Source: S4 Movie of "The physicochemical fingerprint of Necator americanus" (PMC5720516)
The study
The authors examine the surfaces of the infective third-stage (L3) larva of the human hookworm Necator americanus. The L3 is enclosed in a sheath, formed from the shed cuticle of the previous (L2) stage, which is lost around the time of skin infection. They look for ways to control this loss (exsheathment) so that the sheath and the underlying L3 cuticle can be studied separately.

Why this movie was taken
It is one of a set filming larvae on bare glass or on glass coated with poly-L-lysine, a positively charged polymer, at 20°C (room temperature) or 37°C (to mimic contact with a human host). This one is the coated, 37°C condition, captioned as a single larva. Larvae are axenic and unlabelled, with no genetic modification; the image is a single greyscale view from an inverted optical microscope. The objective, frame interval and scale for this movie are not stated, and no clock or scale bar is visible in the frames supplied.

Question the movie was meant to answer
How do the larva and its sheath behave on the coated surface at 37°C?

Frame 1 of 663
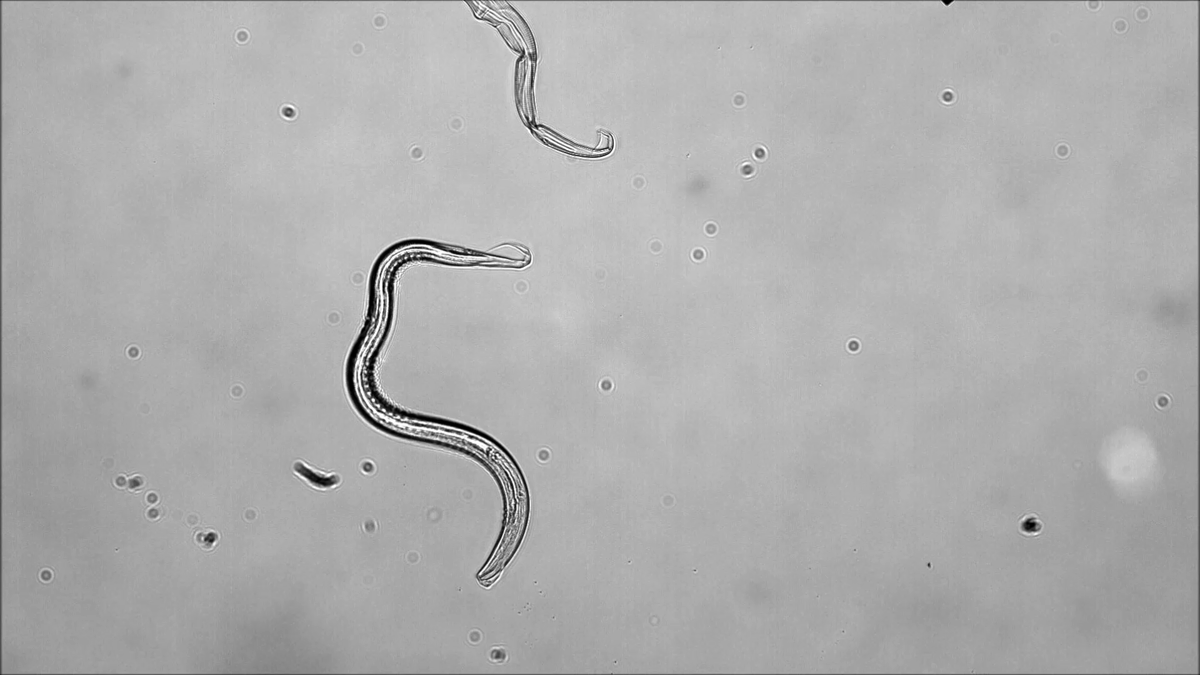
The system is a hookworm infective larva, a non-feeding stage that lives on stored reserves and waits for skin. Its body wall works against internal fluid pressure: longitudinal muscles bend the flexible L3 cuticle into waves. Around it lies the sheath, the retained L2 cuticle, a dead, separate sleeve that the larva must leave around the time of infection. Here host-like warmth may activate the larva, while poly-L-lysine, being positively charged, could hold a negatively charged sheath so that the animal can pull against it. Whether that happens is what the movie tests.

The larva is still at least partly sheathed. At one end its body tapers to a point well short of a clear, empty sleeve of sheath, so body and sheath are already separate there. This is probably the tail, since the opposite quarter of the body is clearer, as expected for the pharynx, and the granular stretch between resembles intestine with its reserves. Folds at that presumed head end may also be sheath, but I cannot tell whether it is open. The deep S-bend fits muscular undulation, though one frame cannot show movement. Nearby lies a transparent, creased tube with no body visible inside, probably a cast sheath, suggesting that another larva, out of view, has already exsheathed.

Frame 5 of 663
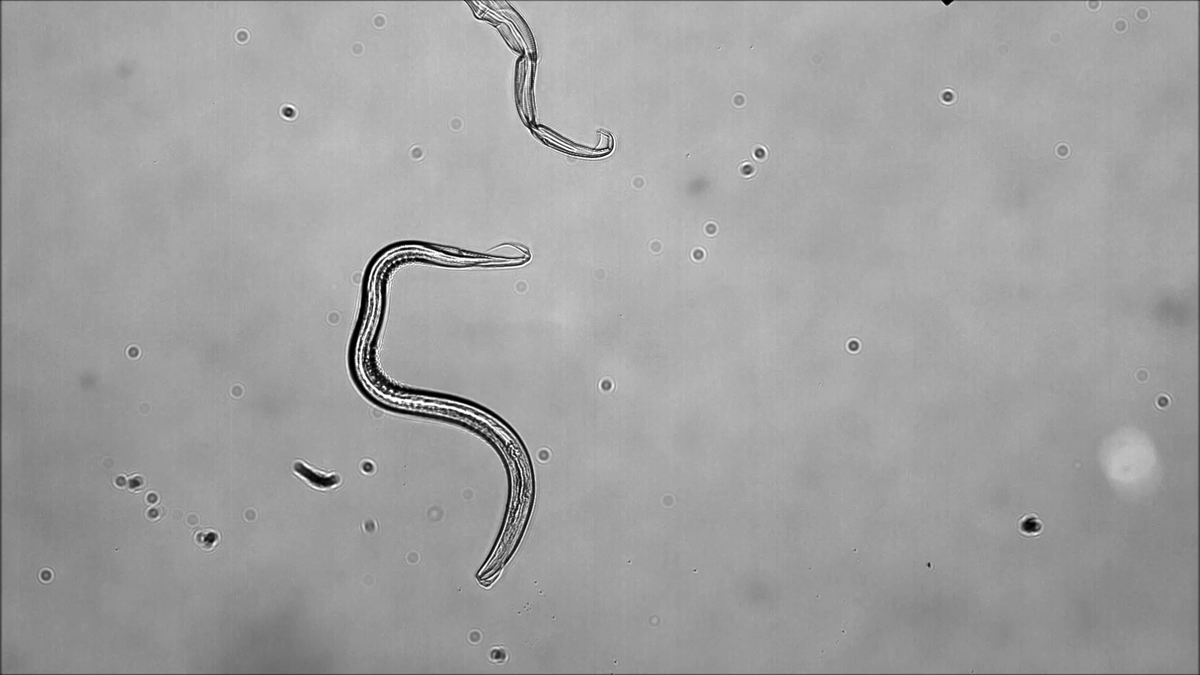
The larva is alive and actively bending inside its sheath. Its longitudinal muscles probably shorten on one side while the opposite side lengthens against internal pressure, reshaping the middle of the S over these few frames. The mid-body bends shift, and a landmark near the probable pharynx–intestine junction moves sideways and somewhat toward the presumed head. This confirms the muscular undulation that frame 1 could only suggest.

Both ends stay almost exactly where they were, including the empty sleeve beyond the tail, so the animal flexes without travelling. The sheath may be held there by poly-L-lysine, but so short an interval, with no bare-glass comparison, cannot separate adhesion from bending that simply has not yet moved the ends. Fine ridges line the inside of the bend, probably where the sheath buckles under compression.

The larva has not clearly advanced out of the sheath, and the empty cast does not move.

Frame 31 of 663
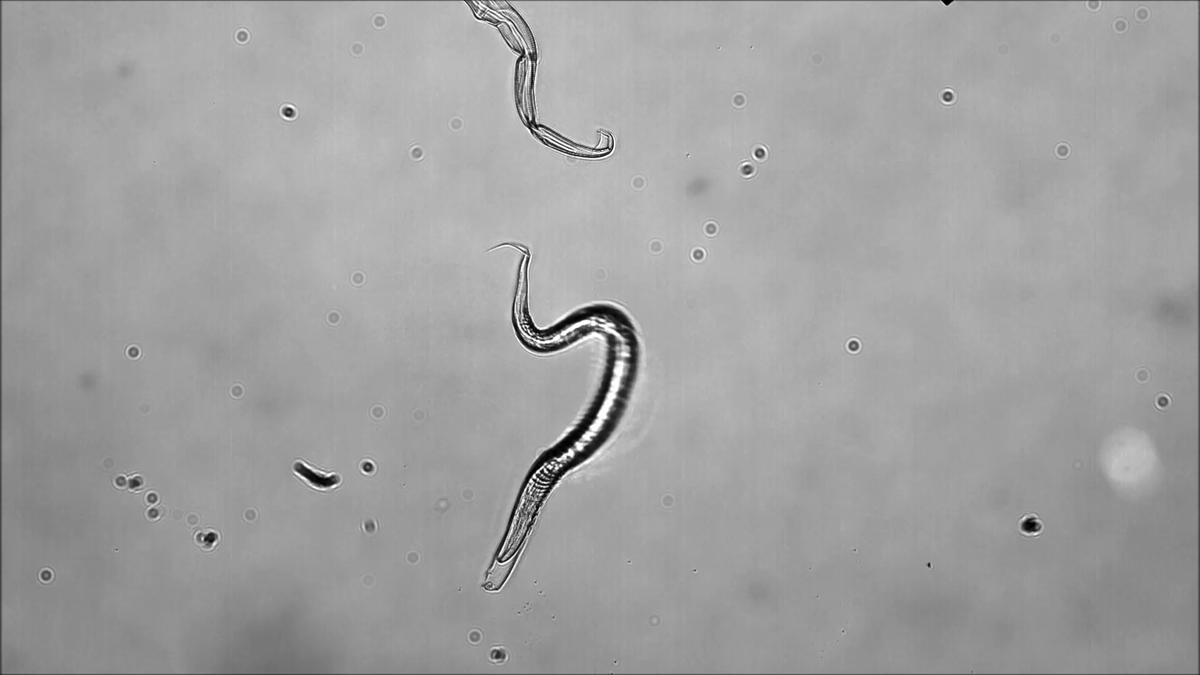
The larva is now thrashing inside a sheath that stays pinned at both ends. After bending, then nearly pausing, it throws its mid-body across to the opposite side, probably by switching contraction between opposing longitudinal muscles. The mid-body blurs as it leaves the focal plane, so it has probably lifted off the glass while the ends stay down. Holding through such a swing strengthens the case for adhesion to poly-L-lysine, though only bare glass could show the coating is responsible.

At the head end, the larva has drawn back from its sheath, leaving a clear sleeve beyond its rounded tip. The body therefore slides freely within the old cuticle, probably pulled back by the bending or by shortening. Cross-ridges behind the pharyngeal region suggest the slack sheath is buckling. This is withdrawal, not escape.

At the tail, a fine sheath tip stays put while the rest pivots around it, so the "empty sleeve" in frame 1 was probably partly this tip folded back.

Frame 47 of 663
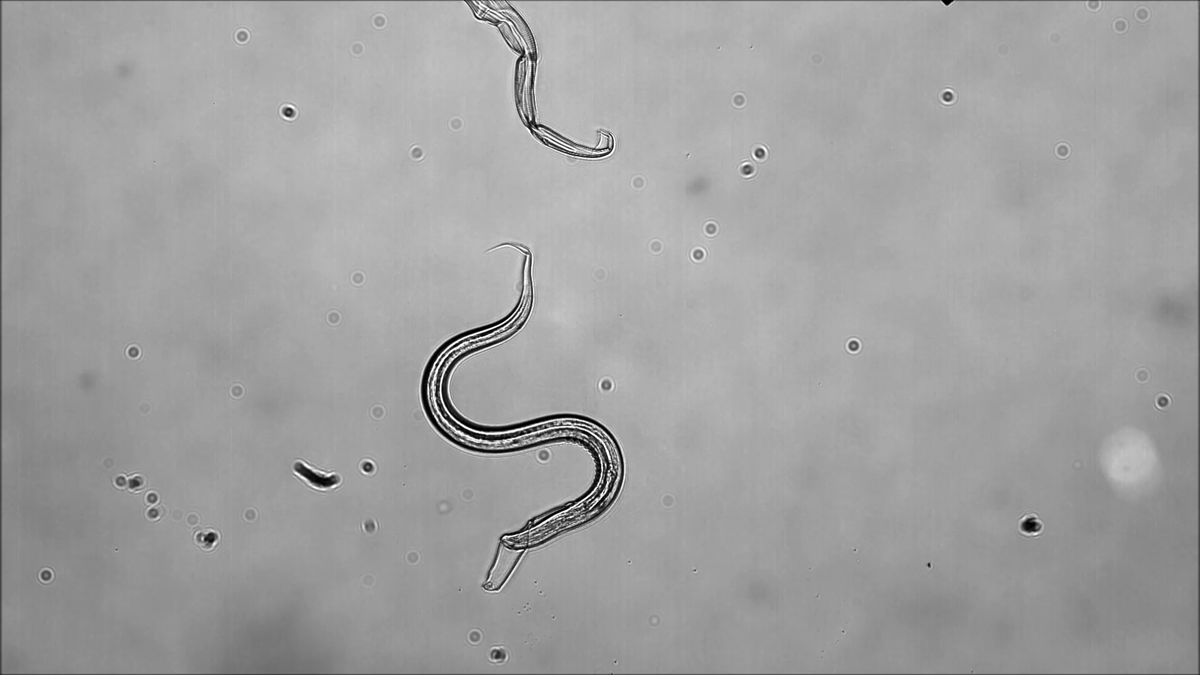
The larva is now driving itself backwards inside its sheath. Its mid-body settles back into the focal plane, nearly pauses, then sends its bends headward, carrying the compressed inner side of the curve past the probable pharynx–intestine junction. In nematodes generally, a tail-to-head wave produces reverse thrust, so opposing longitudinal muscles are probably contracting in that sequence.

The head retreats accordingly, lengthening the empty sleeve ahead of it. This favours backward undulation over simple shortening as the cause of the withdrawal. As the anterior body swings sideways, the sleeve stays pinned and the sheath kinks around the head like a hinge. The head now presses near the sleeve's side wall, with folds crossing it, but I see no clear breach or escape.

The sheath's ridges vanish behind the pharynx and form along the concave bend, supporting local buckling under compression. Both sheath tips still hold, which fits adhesion to poly-L-lysine.

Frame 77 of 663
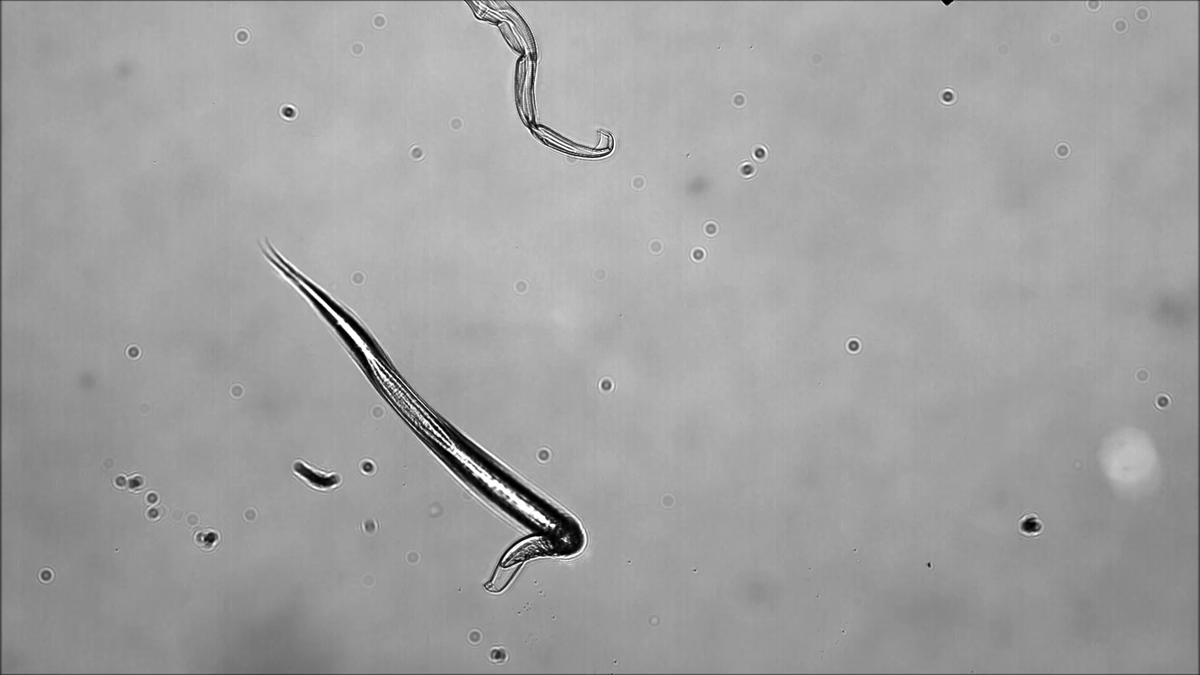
The larva has broken its tail anchorage, leaving the head end of the sheath as the only evident attachment. After a near-pause, the larva tightens its S again, and ridges form inside the mid-body bend as well as the anterior one, as expected if the sheath buckles wherever it is compressed. The head slides partly back into its empty sleeve, so the withdrawal was reversible.

Then, within a few frames, the tail releases and swings across while the body straightens. Muscle contraction, aided by elastic recoil of the bent, pressurised body, probably overcame the hold. Blurring and strong contrast changes suggest the body has lifted off the glass, folding sharply near the head beside the fixed sleeve.

The hold is therefore local and can fail, so "pinned at both ends" was only temporary. This fits uneven adhesion to poly-L-lysine but does not prove it. The head remains within the sleeve; I see no escape.

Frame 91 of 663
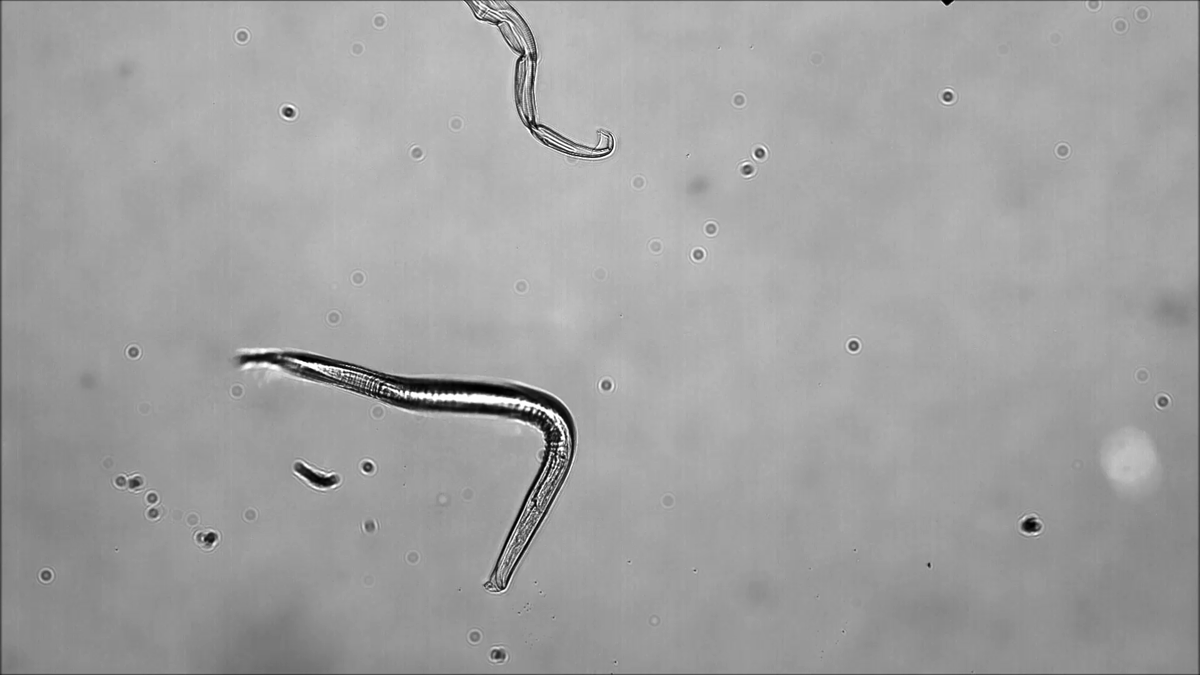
The larva is now pushing forward inside its sheath, undoing its earlier retreat. The freed body first snaps from nearly straight into an S. The head then slides down the empty sleeve until it almost fills it, and the sharp fold behind it shifts tailward and opens into a rounded bend. In nematodes generally, bends passing from head to tail give forward thrust, so the longitudinal muscles have probably reversed the sequence inferred at frame 47. Straightening of the folded, pressurised body probably helps extend the anterior region.

The sheath tip at the head does not move, so this anchorage withstands pushing as well as pulling. I see no opening there: the head stops at the tip, so this is re-entry, not exsheathment. The tail stays free, swings again as the S flattens, and blurs, probably lifting off the glass. Regular ridges follow the insides of the bends, as expected from local buckling. A single firm hold fits patchy adhesion to poly-L-lysine, though the cause remains untested here.

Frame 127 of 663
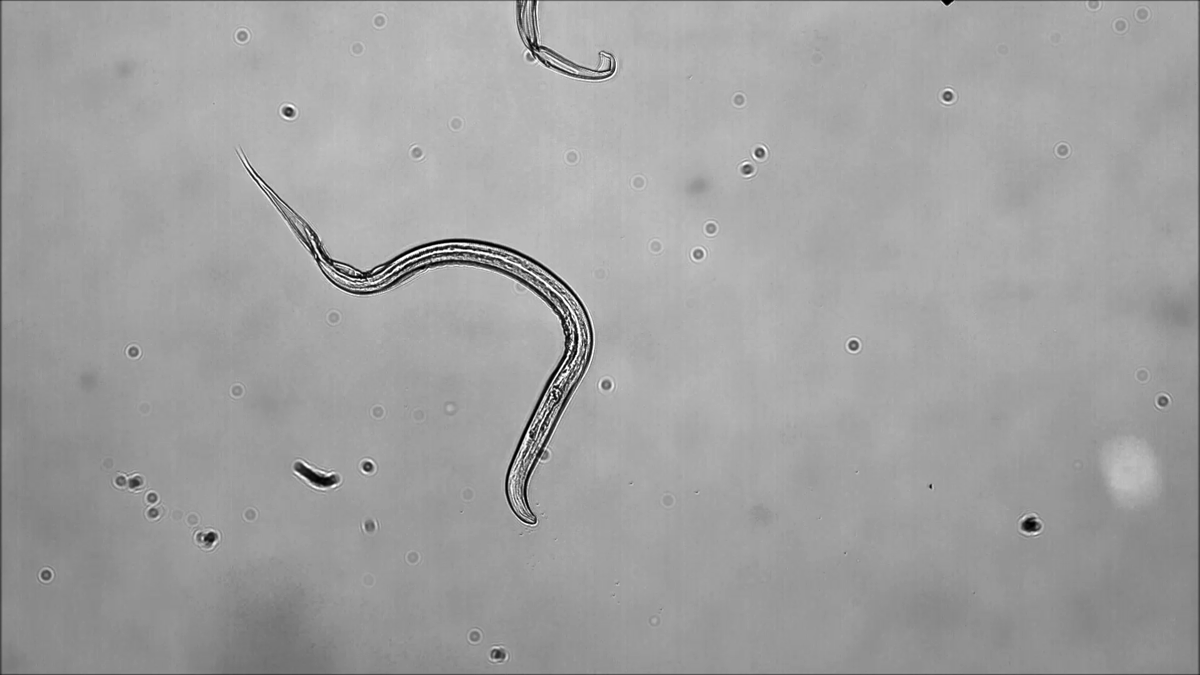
The larva is now pressing its head against the front of the sheath, has worked the sheath tip loose from the glass, and is drawing its tail end away from the old cuticle. The freed tail first whips round, restoring the S, and then the body slows and holds nearly the same bends. The head gradually fills the last empty space at the sheath tip, and the landmark near the probable pharynx–intestine junction creeps headward. Behind the body, the tail sheath narrows, kinks and gathers into loose folds, as expected if the tissue filling it slides forward. Sustained muscle tone and internal pressure probably drive this slow push.

The larva and the cast shift together, so that large displacement is movement of the field, not crawling. Measured against the cast, a small flap at the tip peels away with the head, which then swings about one and a half body widths to one side of the former anchorage and hooks there. No empty sleeve stays behind, so the last hold at this end has failed. I cannot see a clear rim or opening at the blunt tip, so exsheathment remains unproven.

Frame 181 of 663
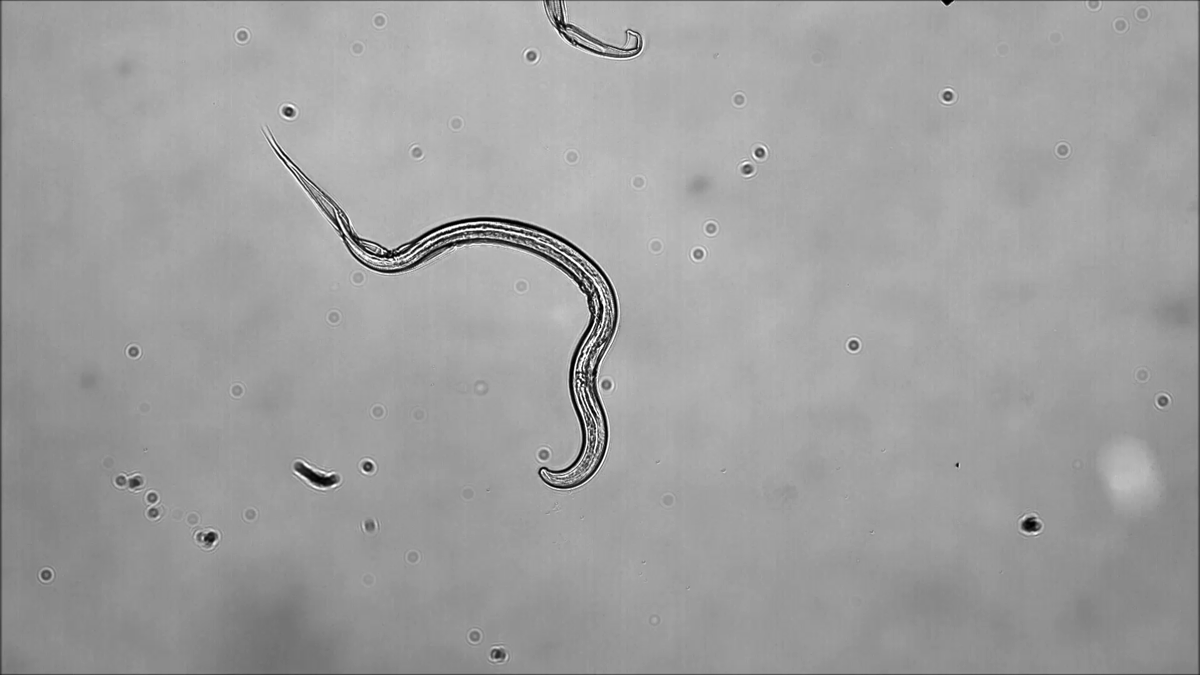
The larva is now searching with its front end, curling it from side to side while the rest of the body holds still. The hook at its head reverses: the tip swings across, fairly quickly at first, then more slowly curls tightly toward the opposite side. The bend behind it shifts tailward through the pharyngeal region, so the longitudinal muscles are probably contracting alternately from the head backwards. This wave stops short of the mid-body arch, and the tail-sheath folds hardly change. The push seen at frame 127 has therefore stalled, with no clear further advance.

Measured against the cast, the head has left its former anchorage, and no empty sleeve remains stuck there. This favours the first alternative from frame 127, that the sheath tip came loose from the glass with the head still filling it. The narrow blunt tip shows no clear rim or tear, so breaching is neither shown nor excluded. If poly-L-lysine provided the hold, it has now failed here too; the tail may have re-stuck or simply be inactive.

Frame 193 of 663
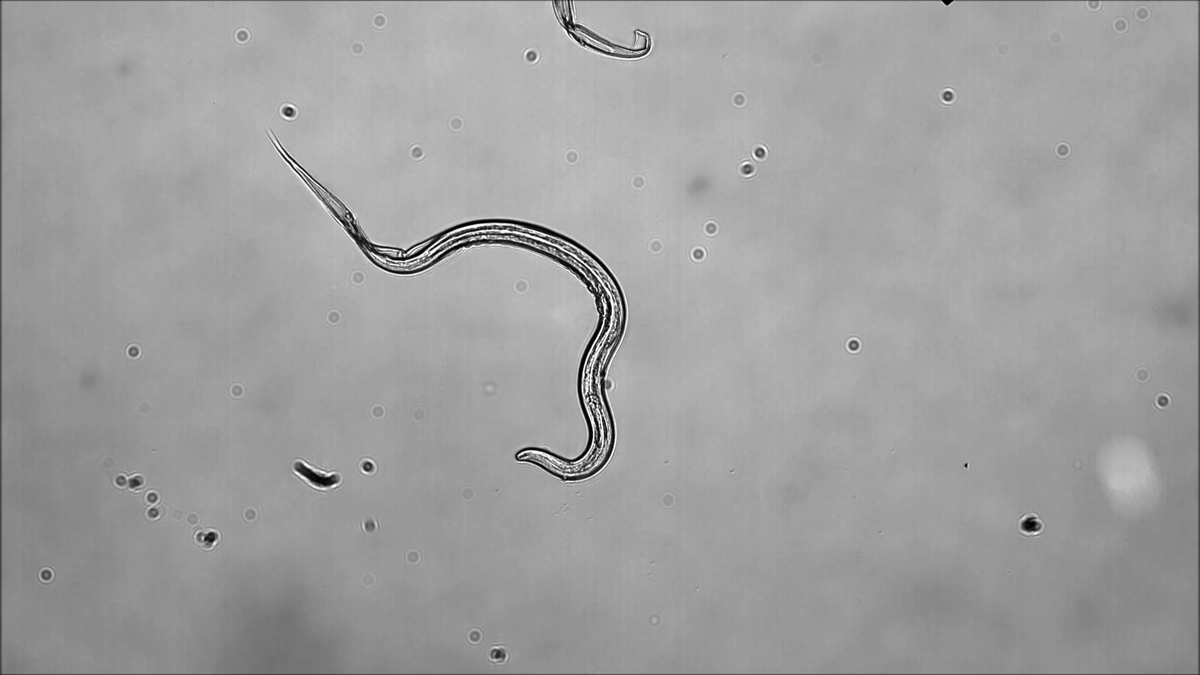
The larva now appears to be breaking out of its sheath head first. After a brief hold, the head abruptly lengthens past a small notched step on the outside of its curve, pauses, then extends again and bends its tip outward. The narrower head beyond this step is best explained as the L3 emerging past the torn rim of the old cuticle, though a fold of sheath could look similar, and I see no detached cap.

The rest of the body supports this reading: the probable pharynx–intestine junction creeps headward while the tail sheath narrows and its folds tighten, as if the tissue filling it has slid forward. The stall described at frame 181 was therefore probably a hold before the breach. Sustained muscle tone and internal pressure probably drove the tip through, and sudden yielding of the sheath would explain the quick first step. Enzymatic weakening of the sheath is possible but not visible here. Most of the body remains sheathed.

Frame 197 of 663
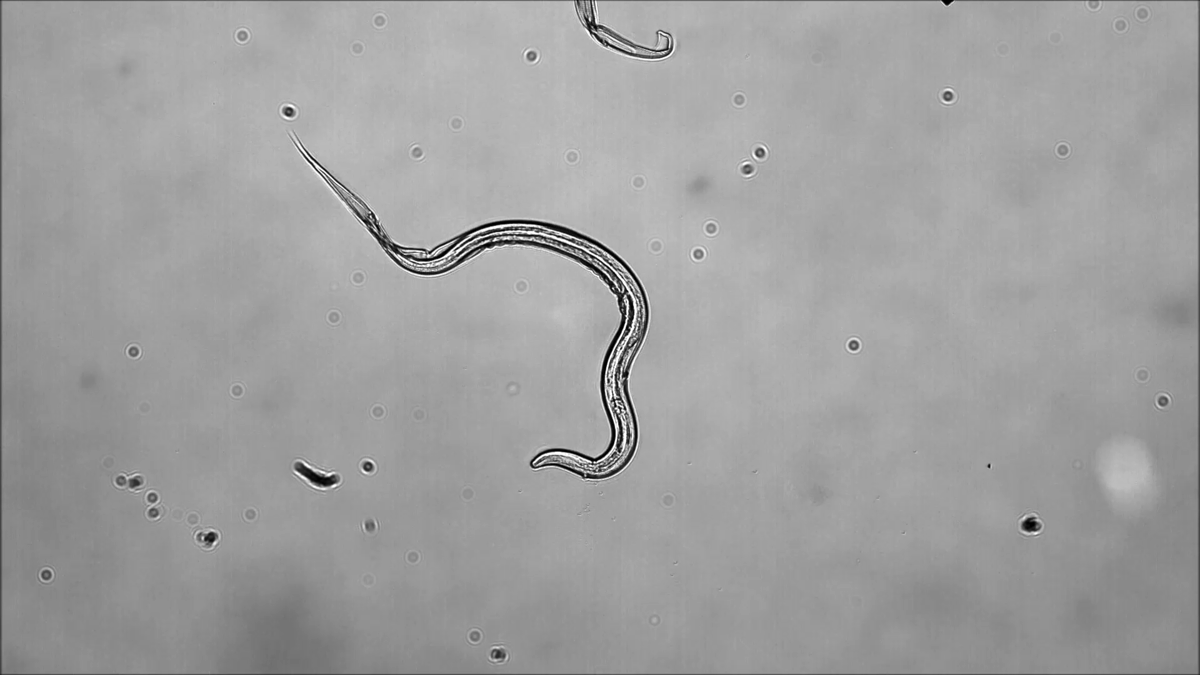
The larva is continuing its head-first push, sliding a little further past the probable rim of its sheath. Measured against the cast, which shifts with the larva as the field moves, the body behind the head and the fine tail-sheath tip stay almost in place. The head moves outward and its tip curls further away from the inside of the hook behind it. The stretch beyond the step lengthens only slightly, and the probable pharynx–intestine junction creeps headward by a similarly small amount. The tissue therefore probably slides forward rather than the tip merely bending.

A step now shows on the inner side of the curve as well, roughly opposite the outer one. A paired step is what a ring-like torn edge around a narrower L3 should give, so this strengthens the breach proposed at frame 193, although a fold crossing the whole sheath remains possible and I see no cap. Muscle tone and internal pressure probably supply the slow push, while the tail sheath, still folded and nearly stationary, may provide resistance.

